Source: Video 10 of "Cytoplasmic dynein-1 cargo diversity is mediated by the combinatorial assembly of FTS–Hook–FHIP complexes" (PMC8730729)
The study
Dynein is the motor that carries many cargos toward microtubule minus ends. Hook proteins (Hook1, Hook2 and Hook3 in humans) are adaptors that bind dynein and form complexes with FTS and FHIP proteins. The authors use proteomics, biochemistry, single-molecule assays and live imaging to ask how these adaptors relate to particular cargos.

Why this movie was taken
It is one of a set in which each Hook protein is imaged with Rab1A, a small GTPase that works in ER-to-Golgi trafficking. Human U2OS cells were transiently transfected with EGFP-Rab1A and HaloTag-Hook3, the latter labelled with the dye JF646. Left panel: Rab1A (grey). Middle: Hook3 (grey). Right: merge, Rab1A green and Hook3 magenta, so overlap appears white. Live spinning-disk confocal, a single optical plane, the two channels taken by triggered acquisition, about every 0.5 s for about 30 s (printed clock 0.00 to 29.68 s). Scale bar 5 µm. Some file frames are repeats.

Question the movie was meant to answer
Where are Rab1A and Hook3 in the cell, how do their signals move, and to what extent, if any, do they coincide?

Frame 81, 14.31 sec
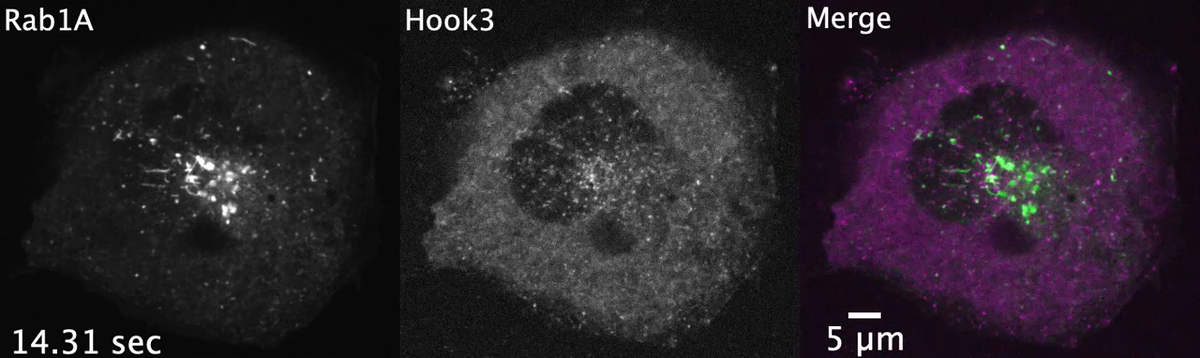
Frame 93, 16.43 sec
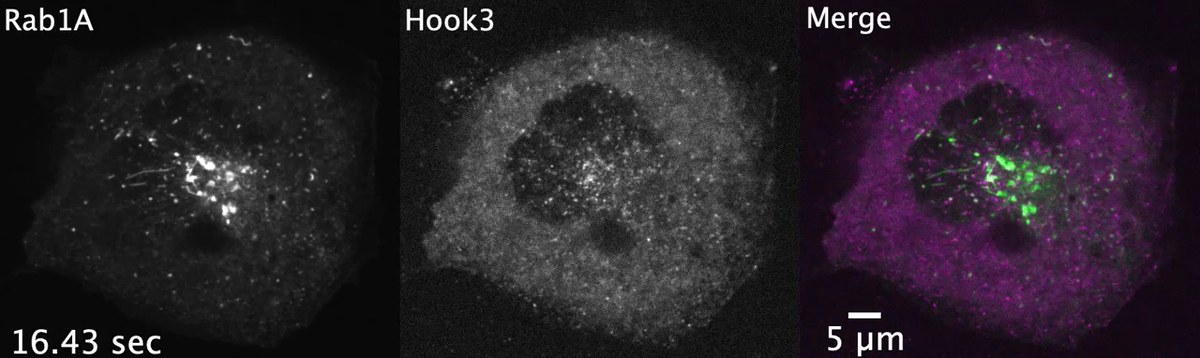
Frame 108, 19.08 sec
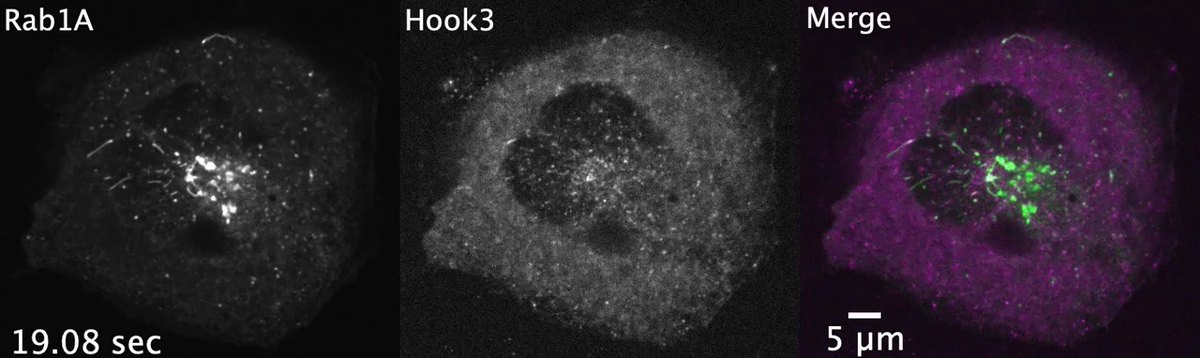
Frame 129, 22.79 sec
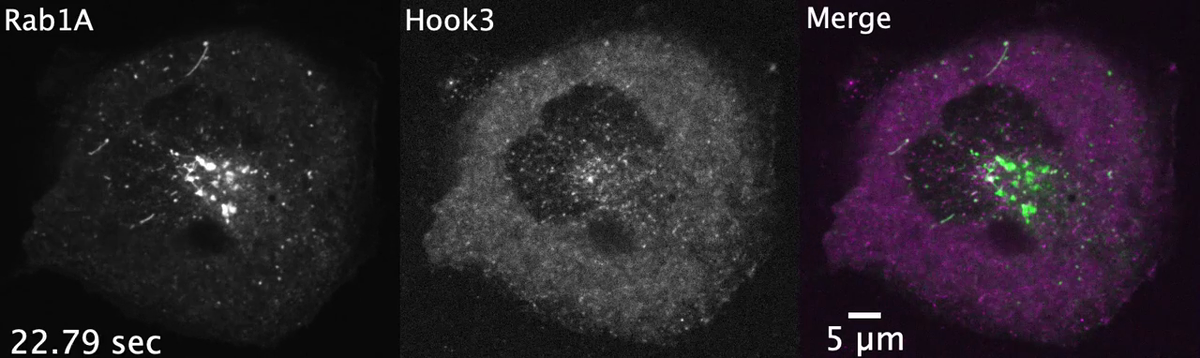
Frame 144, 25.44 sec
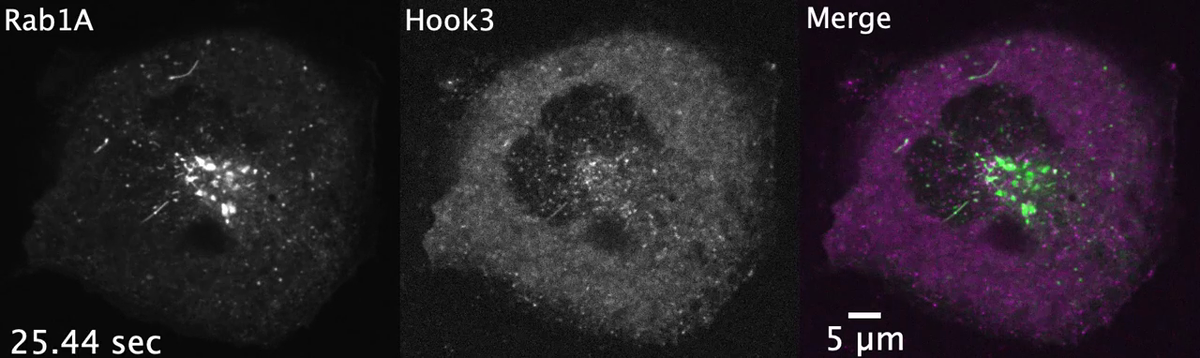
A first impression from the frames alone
Hook3 rides a Rab1A tubule outward on its trailing half and stays at the cluster-facing end when the tubule recoils. Seen: Rab1A and Hook3 draw out together into a line from about 17 s and shift away from the cluster. Hook3 is clearest on the rear half. When the outer end slips back after about 20 s, Hook3 persists as a spot at the inner end, where Rab1A also thickens. Inference: if minus ends lie near the cluster, Hook3 sits where a minus-end motor would resist while a different motor leads, so the adaptor may act as a brake or anchor on a carrier moving outward. Established: Hook3 binds dynein-dynactin and, in other work, the kinesin KIF1C. That alternative predicts Hook3 at the leading tip, which is not what is clearest here, although the cytosolic pool could hide weak tip signal.

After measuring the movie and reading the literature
Hook3 stays at one membrane tube's inner end
In one membrane tube that was drawn outward and then shrank back, the motor adaptor Hook3 was concentrated at the inner, bulkier end, but other tubes in the same cell did not share this layout, and the movie cannot show whether Hook3 acts there as a brake.

The first reader's description is confirmed for one tubule in one cell; the brake reading could not be tested, because no dynein, kinesin or microtubule end is labelled.

Near the nuclear edge a compact Rab1A structure, already carrying Hook3 on its cluster-facing side, draws out into a tube about 5 um long. The tip leads at about 2 um/s and the Hook3 peak follows at about 1 um/s. While the tube is stretched, Hook3 is concentrated in the inner third and near background in the outer third, although Rab1A is nearly even by f111-f117. The tip then slips back 3.7 um, decelerating, while the Hook3 peak holds within 0.2 um and Rab1A swells there. Tubule-free frames along the same lines gave smaller gradients at four of five frames tested, f126 being the exception, and Hook3 was spread along the tube at f120-f126.

Does Hook3 generally face the cluster? Not in this cell: 6 of 11 tracks. Hook2 gave 5 of 10, and Hook1 was almost absent. Does it generally trail? 5 of 7 moving tracks, one by a negligible margin, and one outward track carried it in front. Hook3 polarity did follow Rab1A polarity (r=0.81, leave-one-out 0.74-0.90), more than Hook3 taken from the wrong time (0.12-0.63), although that null is not zero. A second tubule carries Hook3 on a Rab1A swelling while moving inward. The spot is near the outer end at f132-f135, then mid-object as a strand appears behind it. It speaks against a strict cluster-facing rule but does not establish a rear rule.

My preferred account, at about even odds, is ordinary: Hook3 sits on the bulky body of this carrier, another force draws out a Hook3-poor tube, and the tube shortens back when that force fails. Membrane amount alone is not enough, and the Hook3 and Rab1A peaks separate at f96-f102, which keeps a separate Hook3 organelle travelling alongside in play. A dynein brake is possible for this tubule and untested.

The source paper reports partial overlap and shows this cell as a time projection that removes direction; its other Rab1A tubule figures and model show no Hook3 profile. The nearest work maps kinesins to the front or back of Rab6 vesicles. What is left as new is one described event with Hook3 at the fixed end of a recoiling Rab1A tube. Many tubules aligned by direction of travel, with polarity marked, would decide it.

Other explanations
1. Brake or anchor: Hook3-dynein at the cluster-facing end resists an outward kinesin. It needs polarity and dynein markers or motor inhibition; none can be run here. For: 1 tubule with Hook3 trailing, then stationary during recoil. Against: cluster-facing Hook3 in only 6/11 tracks; in the second tubule Hook3 starts toward the outer end while moving inward (f132, f135). About 0.2.

2. Hook3 with KIF1C pulls the leading tip. Against: outer-third Hook3 -5 to 7 at f105-f117. For: one outward track with Hook3 in the leading half (f60-f93), and Hook3 peaks ahead of the Rab1A peak at f96-f102. About 0.08.

3. A separate Hook3 carrier, such as a Rab5 endosome, travelling with the tube. For: the paper finds Hook3 on Rab5B endosomes; many Hook3 puncta; the variable offset above. Against: Hook3 forms a line along the tube at f99-f108 and moves with it. A Rab5 marker is needed and absent. About 0.15.

4. Nuclear-edge contrast, bleed-through or channel lag. For: f126 is within the null. Against: null exceeded at 4/5 frames; some Rab1A tubes over the nucleus have almost no Hook3 (-2/1); polarity persists after outward motion stops. About 0.07.

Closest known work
Nearest: PMC7710357 (opened, passages): sub-pixel motor positions on moving Rab6 vesicles; KIF5B and KIF13B at the front in plus-end runs, KIF5B at the back on reversal, read as tug-of-war. Same logic. New here: an adaptor (Hook3) on one Rab1A tubule, with recoil, but n=1 and no motor label.

PMC8730729 (source; opened): same movie; reports overlap, not position.

PMC4021352 (opened, passages): ER-to-Golgi carriers; kinesins act against dynein, COPI domain faces the Golgi. Same pathway; no Hook3.

PMC11188082 (opened, passages; preprint): JIP4 extends and RILPL1-dynactin retracts lysosomal tubules. Same opposing-adaptor behaviour; other organelle.

PMC11996680 (opened, passages): HOOK3, dynein and KIF1C in one complex in vitro, mostly moving one way; argues against simple tug-of-war. No tubules.

PMC12152161, PMC6584639 (search openings only): Hook3-KIF1C.

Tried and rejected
Cluster-facing Hook3 as a rule: not supported (6/11). Hook3 always at the rear: my earlier wording, withdrawn. The second tubule shows Hook3 near the outer end only at f129-f135 (0-0.23 of the length from that end); at f138-f144 it is at 0.35-0.40 because a Rab1A strand lies behind the swelling, by f147 at 0.71, and at f126 it was at 0.87. Whole-object thirds also show no steady outer bias (f135 14/23/0, f141 8/33/18).

The survey keeps near-straight, radial tubes; it misses the second tubule while it moves inward, and it scores the focal tubule as nearly still because outward and recoil phases cancel. Hook2 polarity did not clearly follow Rab1A (r=0.37, p=0.29). The first survey used wrong cell centres for the Hook2 and Hook1 movies and was discarded for those.

Edge-of-nucleus artefact: rejected except at f126. Some kymograph spans starting at 2-3 px include a neighbouring spot, so inner ends come from a check.

